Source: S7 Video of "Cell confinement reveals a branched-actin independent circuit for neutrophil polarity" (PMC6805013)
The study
The authors use human neutrophil-like cells (differentiated HL-60) to test how branched actin assembly and mechanical forces contribute to cell polarity and movement. They knock out components by CRISPR and squeeze cells in a PDMS device whose chamber height is set by vacuum.

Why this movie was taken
It follows the same cells while the degree of confinement is changed. The cells are WAVE-null (HEM1 knockout, so they lack the WAVE complex, an activator of Arp2/3-driven branched actin assembly). They sit on fibronectin-coated glass; the set-up uses medium with caged chemoattractant (fMLP), but when it was uncaged for this movie is not stated. Greyscale is PakPBD-mCitrine, a biosensor that binds active Rac; it also gives a cytosolic background. Single confocal plane, one panel. Chamber height is switched repeatedly between 6 and 4 µm and printed beside the clock. The clock runs 0 to 1200 s over 241 frames (about 5 s apart). Scale bar 10 µm.

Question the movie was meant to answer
What, if anything, happens to cell shape, protrusions and the distribution of the Rac reporter when the chamber height is changed?

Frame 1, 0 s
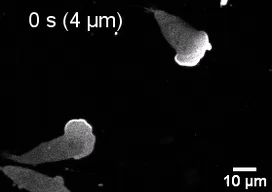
These are human neutrophil-like cells, which normally crawl by keeping a Rac-driven front and a contractile, RhoA- and myosin-driven rear. At the front, active Rac recruits the WAVE complex, which switches on Arp2/3 to build the branched actin that pushes out a thin lamellipodium. Actin assembly and membrane tension are thought to feed back on Rac, helping to keep a single front. These cells lack WAVE, so that main route from Rac to branched actin is cut. Switching the ceiling between 4 and 6 µm tests whether squeezing alters where Rac is active and what kind of protrusion forms.

At 4 µm the cells are already polarized without WAVE. In the upper cell, PakPBD is concentrated along a broad, lobed front and falls to cytosolic level in the body, which tapers to a rear with thin strands, probably retraction fibres. Its neighbour carries a weaker rim of reporter on one rounded lobe, opposite a long tail. The third, partly out of view, shows little enrichment and a few small knobs. So Rac can be activated locally without WAVE. The smooth, rounded lobes could be bleb-like or driven by other actin nucleators; one frame cannot tell which, nor whether the cells are moving.

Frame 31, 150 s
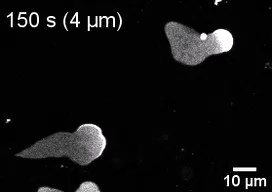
At a constant 4 µm, both well-seen cells dismantle one Rac front and build another, so the reporter pattern can reorganize with no change in height. In the upper cell, PakPBD first intensifies across the original front, peaking near 50 s. As that front fades, the tail end pulls in and at about 60 s briefly flares into a Rac-rich, knobbly edge, then smooths. The old front rallies once near 100 s. By 125 s PakPBD gathers instead on the flank beside a persistent bright knob, and by 150 s this site has become a smooth, rounded lobe on a neck, with the old front at body level.

The neighbour loses most of its rim by 50 s, forms two Rac-rich tips at 75 s, then keeps only one. In both cells this looks like competition between sites, probably for shared Rac regulators or through membrane tension.

Without WAVE, fronts still form but seem unstable, and the bodies turn more than they travel. The new lobe advanced about 10 µm in 50 s. Pressure could be driving it, but its PakPBD exceeds the body's, so it is not simply filled with cytosol. Actin is not labelled, so its role remains open.

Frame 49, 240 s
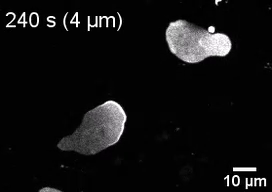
Without WAVE, the neighbour now crawls: its rear advances about 18 µm in 90 s as the long tail shortens steadily, while its front extends up to about 13 µm. PakPBD stays at this front but its peak shifts: one shoulder at 165 s, a rounded dome at 195 s, two adjoining lobes at 210 s, then one broad rim. The lobes here merge into a single front rather than one extinguishing the other, and each shift steers the cell. The rear is probably drawn in by myosin contraction.

The upper cell goes nowhere. Its lobe stops advancing and dims, though it stays brighter than the body, with a sharp border between them whose cause is unclear. As it weakens, a Rac-rich ruffled edge appears at the opposite end by 200 s, peaks near 220 s and is weakening by 240 s, consistent with two fronts competing.

Height is still 4 µm, so cells under the same confinement can either keep a front or stall.

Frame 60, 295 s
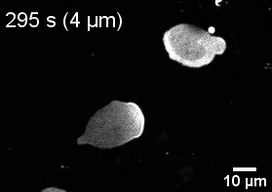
Still at 4 µm, the upper cell replaces its stalled lobe with a new Rac front. By 260 s the lobe has lost more than half of its peak PakPBD excess, before the strong new signal appears, so its decline probably freed Rac regulators or relieved inhibition, rather than the new front shutting it down. By 270 s the cell has pushed out a Rac-rich crescent on its flank, about 2 µm in 10 s. It then gains little ground; instead, at 290 s a separate Rac-rich patch appears at the end opposite the shrinking lobe, where the ruffled edge stood earlier, and by 295 s the two sites have joined into one band. So Rac switches on at a second site rather than only creeping out from the first, and these sites merge instead of competing. None of this needs WAVE. The broad band looks more sheet-like than the rounded lobe, but actin remains unseen.

The neighbour keeps crawling, its front and rear both advancing roughly 8 µm, so protrusion and rear retraction stay coupled. Its front advances through successive bulges, and by 295 s PakPBD occupies a narrower cap, with one shoulder dropping to near cytosolic level.

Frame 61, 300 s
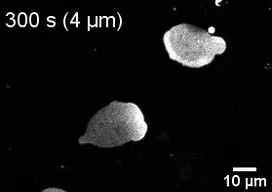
Still at 4 µm, the neighbour steers its front by pushing out one part of it. A rounded bulge advances about 1-2 µm in 5 s beside a front edge that barely moves, leaving a shallow notch between them, while the tail tip follows by less than 1 µm. The bulge emerges where a thin PakPBD rim already lay at 295 s, so active Rac marked the site before it expanded. Its signal exceeds the body's, so inflowing cytosol alone does not explain it. Pressure could still be pushing out a weakened cortex, or WAVE-independent actin could be driving it.

PakPBD now also grades several micrometres behind this front, perhaps because Rac activity has spread along the membrane. However, the upper cell's inner boundaries soften at the same moment without its outline changing, so a small focus shift may contribute. That cell keeps its broad Rac band but gains no ground, showing that local Rac activity need not produce immediate advance.

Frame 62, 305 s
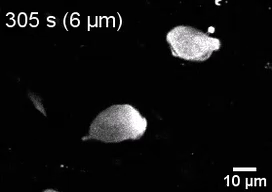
Raising the ceiling to 6 µm starts the flattened cells rounding up within one 5 s interval. Both cross-sections shrink by about a quarter: the neighbour's body narrows from about 20 to 16-17 µm and the upper cell's from about 19 to 15 µm, while the cropped third cell also shows less area. This is probably mostly mechanical, as cortical tension pulls cytoplasm into the new headroom; volume loss need not be involved.

The neighbour keeps its polarity: PakPBD stays concentrated at a front that holds its position, while the flanks and rear draw in, leaving a thin strand, probably an adherent tail.

The upper cell's broad Rac band breaks up. Its margin withdraws, leaving thin, bright-edged folds around dark gaps, perhaps slack membrane or collapsing protrusion, and its old lobe shrinks. Its body brightens, perhaps because reporter left the edge, but a thicker cell and a shifted focal plane would also do this. So release has not erased Rac polarity within 5 s, although the non-advancing band looks more vulnerable than the crawling cell's front.

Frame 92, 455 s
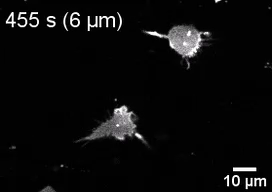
With more headroom, both WAVE-null cells finish rounding up by about 320 s, at half their confined cross-section, then replace their smooth fronts with spikes and stop travelling. By 330 s the neighbour's front has retreated roughly 4 µm and broken into short, PakPBD-rich fingers. It then holds its place while its rear redraws into a long taper, so its front was not sturdier than the upper cell's, as the last note suggested.

Polarity loosens rather than vanishes. The upper cell's reporter gathers into a rim on one side by 355 s, extends along the flank, then a single spike grows from about 4 µm at 405 s to 11 µm at 455 s. The neighbour's spiky front fragments into small ruffles, with a bright spike on its flank.

These fingers may be formin- or Ena/VASP-built filament bundles, favoured when WAVE-driven branching is absent; some could be retraction fibres. The PAK domain in the reporter can also bind active Cdc42 (PMC3731272), and dense membrane brightens thin processes. Bright spots within the bodies may be vesicles or spikes seen end-on.

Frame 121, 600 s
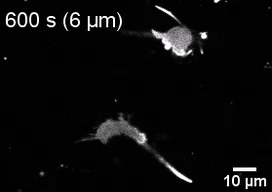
Still at 6 µm, both cells send out one very long spike, and the neighbour turns its own into its dominant protrusion. The tip moves outward at roughly 0.15 µm/s, lengthening the spike from about 9 to 26 µm. Because the body is not pulling away from the tip, this is extension, not a retraction fibre, and probably unbranched filament bundles built by formins or Ena/VASP. Its dimming from 505 to 550 s and later brightening probably reflect tilt through the focal plane, not loss and return of Rac activity.

The cell now repolarizes along this spike: its old ruffled front shrinks, its rear taper draws in, and by 600 s the body is bent toward the spike, with a PakPBD-rich collar at its base. The spike does not yet pull the whole cell forward.

The upper cell stays rounded and unpolarized. Its side spike, now mostly out of focus, lengthens from about 11 to 24 µm as a faint streak, while several other stiff spikes swing. One appears distal end first, so it probably pivoted into focus. Its PakPBD edge patch fades and returns, ending as rounded knobs on one side.

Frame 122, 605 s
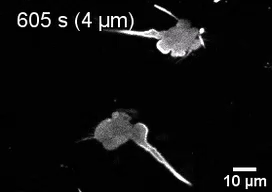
Squeezing back to 4 µm flattens both WAVE-null cells within one 5 s interval and turns their roundish bodies into smooth lobes. The upper cell's body widens from about 11 to 18 µm and the neighbour's from about 9 to 15 µm. This is probably mostly mechanical: displaced cytoplasm spreads sideways and pushes out the cortex where it yields.

Rac activity keeps its place. The upper cell's PakPBD-rich knobs give way to lobes with bright rims on the same side, while lobes elsewhere stay near cytosolic level. The neighbour's collar swells into a rounded lobe with a rim on its outer edge. So lobes can form without local Rac enrichment, and confinement has reshaped the existing Rac sites rather than created new ones.

The spikes survive. The neighbour's tip barely moves, but its proximal shaft now shows two PakPBD-rich edges around a dimmer core, probably because cytoplasm has entered it. The upper cell's side spike brightens along its length, most likely because it was pressed into focus.

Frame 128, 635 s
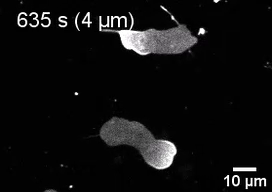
Under sustained 4 µm confinement, both WAVE-null cells convert their spiky edges into one broad Rac front, built where a Rac-rich spike already stood. The neighbour's spike, which I said survived, does not last: its distal part folds back by 610 s and is gone by 615 s, leaving a rounded tongue. The spike's bundle probably buckled or disassembled, and its membrane may have fed the new lobe. That tongue then widens to about 13 µm with a PakPBD-rich rim.

The upper cell's side lobes merge into a wedge that fills in along its spike, carrying the broad front about 15 µm forward. It moves in bursts, slowing at 610-615 and 620-625 s. The distal spike persists as a thin strand.

The rears follow by only about 3-4 µm and fall to cytosolic PakPBD, so the cells first elongate. Pressure-driven cytoplasm could fill these lobes, but their reporter excess again points to local Rac activity. Confinement thus seems to broaden and consolidate an existing polarity axis.

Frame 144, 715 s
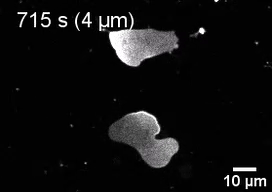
At a constant 4 µm, the two WAVE-null cells diverge, so my claim that confinement consolidates the existing axis holds only for the upper cell. That cell becomes wedge-shaped and crawls. Until 660 s PakPBD spreads along the flank and the front widens without advancing. The front then gains about 4 µm by 690 s and stalls. The rear moves about 8 µm, mostly before 675 s, while drawing out a tether that has let go by 700 s. Contraction probably drives it, shortening the stretched cell.

The neighbour abandons its spike-derived front. Its PakPBD narrows to one shoulder by 650 s as a faint patch appears on the opposite flank. Both sites are active at 660 s; then the flank bulges 4-5 µm, mostly by 675 s, and keeps a sharp Rac rim while the old lobe falls to near-cytosolic level. This fits competition, the old site weakening as the new one rises. The old lobe barely shrinks, so losing Rac does not itself cause retraction.

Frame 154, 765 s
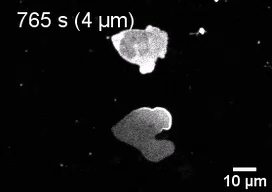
The upper WAVE-null cell loses its single-front organization at constant 4 µm. A PakPBD-rich lobe erupts on its flank by 725 s, merges with the front's corner by 740 s and becomes a bright knob, while the old front stalls. The rear advances about 4-5 µm, shortening the cell, then itself bulges into rounded lobes between 755 and 765 s. These look like blebs, probably raised by contraction-driven pressure. Paired darker areas close behind the front from 740 s are probably nuclear lobes excluding reporter. The body brightens too, so focus or reporter crowding in a smaller cell may exaggerate the apparent spread of Rac activity.

The neighbour keeps its newer front and steers along it. From 750 s a bulge emerges from an existing Rac rim, carrying that shoulder about 5 µm outward, mostly within 15 s. The opposite end tapers, and the abandoned lobe draws in about 2 µm. I said that losing Rac does not cause retraction; a slow, delayed retraction now seems possible.

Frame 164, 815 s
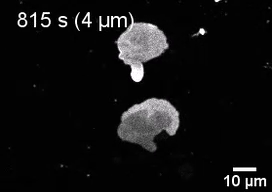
In the upper WAVE-null cell, Rac activity now moves around the margin instead of settling into one front. The rear lobes smooth out by 775 s, as expected of short-lived blebs. A PakPBD-rich patch then appears on one flank, spreads along that margin by 790 s and fades by 800 s, as the old front corner and knob also weaken. Activity next emerges on the opposite side, and within 10 s one site there extends about 5 µm into a smooth, intensely labelled lobe. This travelling pattern fits local Rac self-amplification followed by delayed inhibition. Pressure may extend the lobe, but would not alone explain its reporter excess.

The neighbour broadens its front: a small bulge at 780 s is absorbed by 790 s, and by 815 s PakPBD forms a wide, scalloped peripheral band. Its sharp rim is lost, though a focus shift may contribute. The abandoned lobe shortens by about 7 µm to a narrow stub, strengthening the case for delayed retraction after Rac loss.

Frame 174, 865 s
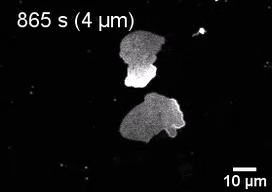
The upper WAVE-null cell now settles into one front, so the wandering Rac activity described last time was a transition. Its narrow lobe mostly widens, from about 5 to 13 µm, while its tip gains only 2-3 µm. At 840 s PakPBD also lines the margins on both sides of the neck; by 865 s these rims have faded and the broad lobe holds nearly all the excess. This fits a winning site spreading sideways, then competing with nearby activity. The body dims, perhaps as the lobe sequesters reporter. The rear follows by about 3 µm.

The neighbour narrows its broad Rac band to one shoulder by 825 s, which buds outward about 3 µm between 830 and 840 s and regains a sharp rim by 850 s. The old front edge also flares, from about 1.2 to 1.6 times body PakPBD between 835 and 845 s, and a rounded lobe bulges from that site by 855 s. Its excess then decays, so Rac marked the site but did not last; pressure probably inflated the lobe. A small knob that pops out beneath the bud at 845 s falls to body level within 10 s and looks more like a plain bleb. By 865 s the Rac rim extends along the edge toward the new lobe, filling the notch between them. The abandoned stub has shrunk to a point.

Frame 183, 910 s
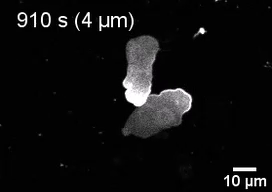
The upper WAVE-null cell turns its winning Rac site into a persistent front and elongates. The front advances about 8 µm in bursts while the rear follows by only 2 µm and the body narrows from about 19 to 14 µm. Contraction at the rear may be squeezing cytoplasm forward, but by 880 s PakPBD excess is confined to a leading crescent while the region behind falls toward body level, so local Rac activity still defines the front. It meets its neighbour at 895 s, pauses about 5 s, then advances along it without losing Rac activity. Contact therefore does not shut this front down; similar earlier pauses make a contact effect uncertain.

The neighbour moves its Rac activity to the front's opposite shoulder. A bulge forms there by 875 s, then by 890 s the rim spreads along the adjoining edge, including the lobe that burst out at 855 s, before contact. That lobe persists, so it has been taken into the front rather than healing over like a bleb. The small knob on the other side gains a bright edge at 870-880 s, shrinks and is gone by about 905 s, consistent with cortex regrowing beneath its membrane. The rear tapers as the cell realigns.

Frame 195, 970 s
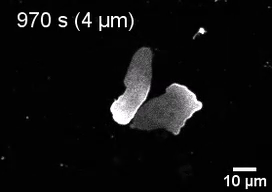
Both WAVE-null cells now hold a single front and crawl at constant 4 µm, leaving in different directions. The upper cell's Rac-rich cap advances steadily by about 10 µm and turns along its neighbour's edge, perhaps because that cell obstructs it. PakPBD leaves the flank knob by 930 s; the remaining bump stays fixed relative to the glass while the cell moves past, so it may be adherent. The rear follows by about 5 µm and narrows from about 14 to 8 µm, probably by contraction. A fainter Rac rim extends back along the flank nearest the neighbour by 970 s, so contact has not suppressed Rac there.

The neighbour spreads its Rac rim before advancing. From 930 to 950 s PakPBD extends along the edge to a small new corner lobe, but the leading edge moves only after 950 s, gaining about 4-5 µm and forming a Rac-rich point. This again suggests that Rac marks the front before expansion; the protrusive force remains unresolved. Its PakPBD-poor rear tapers and follows by about 4 µm.

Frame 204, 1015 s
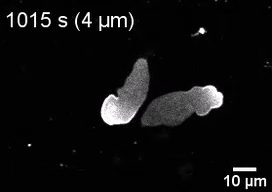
At constant 4 µm, the neighbour concentrates a front that spanned one whole end into a single lobe. PakPBD brightens at the advance point by 980 s while the rims on both shoulders fade, reaching nearly body level by 985-990 s. Only then do the shoulders draw in, mostly by 1000 s, and the body narrows. This supports retraction following local Rac loss, here after only about 10-15 s. The lobe carries the front forward about 9 µm, the rear following by about 5 µm. By 1015 s its trailing side lobe has dimmed, so selection continues within the new front.

The upper cell first extends PakPBD along both flanks by 985 s. A Rac-rich knob on the outer flank then appears briefly without becoming the front. After 1000 s the front itself swings outward, away from the neighbour, gaining about 3 µm as a broad lobe, and the rear retracts about 5 µm. The rim facing the neighbour fades, so contact may bias steering after all, though spontaneous competition would look the same.

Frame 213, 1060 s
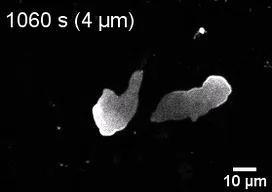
At constant 4 µm, the upper WAVE-null cell spreads its Rac front into a broad wedge, then concentrates activity within it. PakPBD extends around the edge into a trailing corner knob by 1040-1045 s, widening the front from about 14 to 20 µm. The outer edge then becomes scalloped, and by 1060 s the knob nears body level while the outer margin stays bright, again fitting lateral spread followed by competition. This margin gains about 4 µm. The rear follows by about 5 µm and thins to a neck, leaving faint strands, probably retraction fibres, so contraction may be squeezing cytoplasm into the wedge.

The neighbour steers its front away, advancing about 4-5 µm as it broadens; by 1060 s PakPBD is mostly a sharp rim. Its trailing side lobe, dim by 1015 s, collapses only after 1040 s into a nub fixed to the glass, probably adherent. So retraction can lag Rac loss by tens of seconds, perhaps because adhesion varies the delay. Its rear moves about 4 µm, mostly before 1040 s.

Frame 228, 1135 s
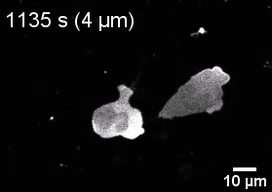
At constant 4 µm, the upper WAVE-null cell swings its Rac polarity through about a right angle without first extinguishing its front. PakPBD travels around the margin: from the original front by 1085 s, along the adjoining edge by 1100 s, into a lobe on the far side by 1110 s. That lobe extends about 6 µm by 1120 s as the old front fades to a thin rim, then stalls. This wave-like handover again fits local Rac self-amplification with delayed inhibition behind it. The reporter-poor areas, clearest from 1100 s, are probably nuclear lobes. The old rear retracts about 9 µm to a knobbed stub but does not become the new front.

The neighbour temporarily loosens its polarity. Its front pushes out a rimmed side lobe by 1070 s, then between 1085 and 1100 s reporter-rich lobes, about twice the adjacent body signal at first, spread rearward along the flank as the front rim blurs. Rac activity has probably spread there, though a focus shift may exaggerate it. Small lobes at body level then appear at the rear by 1105 s, probably contraction-driven blebs. By 1135 s these are gone, a narrower Rac-rich cap has returned, and the rear tapers again; net travel is only a few micrometres.

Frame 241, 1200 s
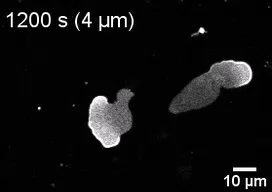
At constant 4 µm, the upper WAVE-null cell returns its Rac front toward the side it had just abandoned, so the turn I described was only temporary. By 1155 s its far-side lobe fades toward body level while PakPBD rises in two rivals: a knob beside the stub and a lobe on the intervening edge. The knob shrivels by 1170 s. The lobe wins, and rimmed bulges then appear along the margin and merge by 1190 s into one front about 20 µm wide. The losing flank draws in about 5 µm and its projection vanishes. Enough recovery from delayed inhibition would let Rac activity return this way.

The neighbour advances by budding lobe from lobe. A rimmed lobe forms by 1145 s, and a second buds from its side by 1155 s and takes over as the first dims; by 1200 s the rim spans both. Its front gains about 9 µm and its rear about 5 µm, leaving a waist, perhaps contractile.

Renewed 4 µm confinement thus supports broad Rac-rich lobes without WAVE, but does not fix their direction.

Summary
Rac normally drives a neutrophil's front partly through WAVE and Arp2/3, while myosin contracts its rear. These cells lack WAVE, yet still localize active Rac. At 4 µm (0-300 s) PakPBD marks broad, smooth lobes and rims. One cell crawls while the other stalls and replaces its fronts. At 6 µm both cells round up over about 15 s (305-320 s), halving their cross-section. By 330-455 s their fronts give way to Rac-rich spikes and small ruffles; each cell grows one spike to roughly 25 µm by 600 s, and neither body travels far.

Back at 4 µm, both flatten largely within 5 s (605 s). By 635 s broad lobes have formed at existing Rac-rich sites and spikes. Over the next ten minutes Rac spreads, splits and moves between competing lobes; the cells crawl, turn and sometimes lose a single front. Some lobes with little reporter excess are probably blebs. Lobes may be driven by pressure, WAVE-independent actin or both; actin and myosin were not imaged here. In a companion movie, a strongly confined WAVE-null cell with an F-actin probe pushes front lobes out beyond its actin-rich cortex, and they start actin-poor, as blebs do. WAVE-independent Arp2/3 networks are also known in other cells (PMC9511706).

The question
Chamber height changes shape and protrusion type. Cells have wide bodies and smooth lobes at 4 µm (0 s), rounder bodies from 305-320 s, spikes and ruffles by 455-600 s, and lobes again at 605-635 s. Rac activity persists at both heights, but shifts from broad bands or caps to spikes and patches, then back. It keeps roughly its place across each switch, so height mainly changes how it is organized; its direction still wanders at constant 4 µm (715-1200 s).

The movie answers partly: clearly for shape and protrusions, less so for Rac. Only two cells are followed through one release-and-return cycle, uncaging time is unknown, and thickness and focus alter reporter brightness. A companion movie agrees, with Rac-rich spikes in weakly confined WAVE-null cells and broad lobes in strongly confined ones.

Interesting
1. Rac activity travels around the margin and returns toward abandoned sides at constant height (765-815 s, 1060-1200 s). This could reflect self-amplification with delayed inhibition that needs no WAVE; local negative feedback on Rac is known at the front of these cells (PMC10553818). Moderately sure of the pattern, unsure of the mechanism. Test: activate Rac optogenetically at one site in confined WAVE-null cells, then re-stimulate after varied delays, with and without actin inhibitors.

2. Rac loss often precedes retraction, by about 10-15 s in one front (around 985-1000 s) but tens of seconds in other lobes (660-815 s, 1015-1060 s). Adhesion or slow myosin recruitment may set the delay. Fairly sure of the order, less of the cause. Test: image PakPBD with myosin, varying fibronectin density.

3. In both cells the longest Rac-rich spike became the site of the new broad front after squeezing (605-635 s); the neighbour's folded into its lobe, while the upper cell's front filled in along its own. Spikes may serve as polarity seeds and membrane stores. Suggestive, from two cells. Test: image actin and membrane during squeezing, and inhibit formins or ablate spikes beforehand.

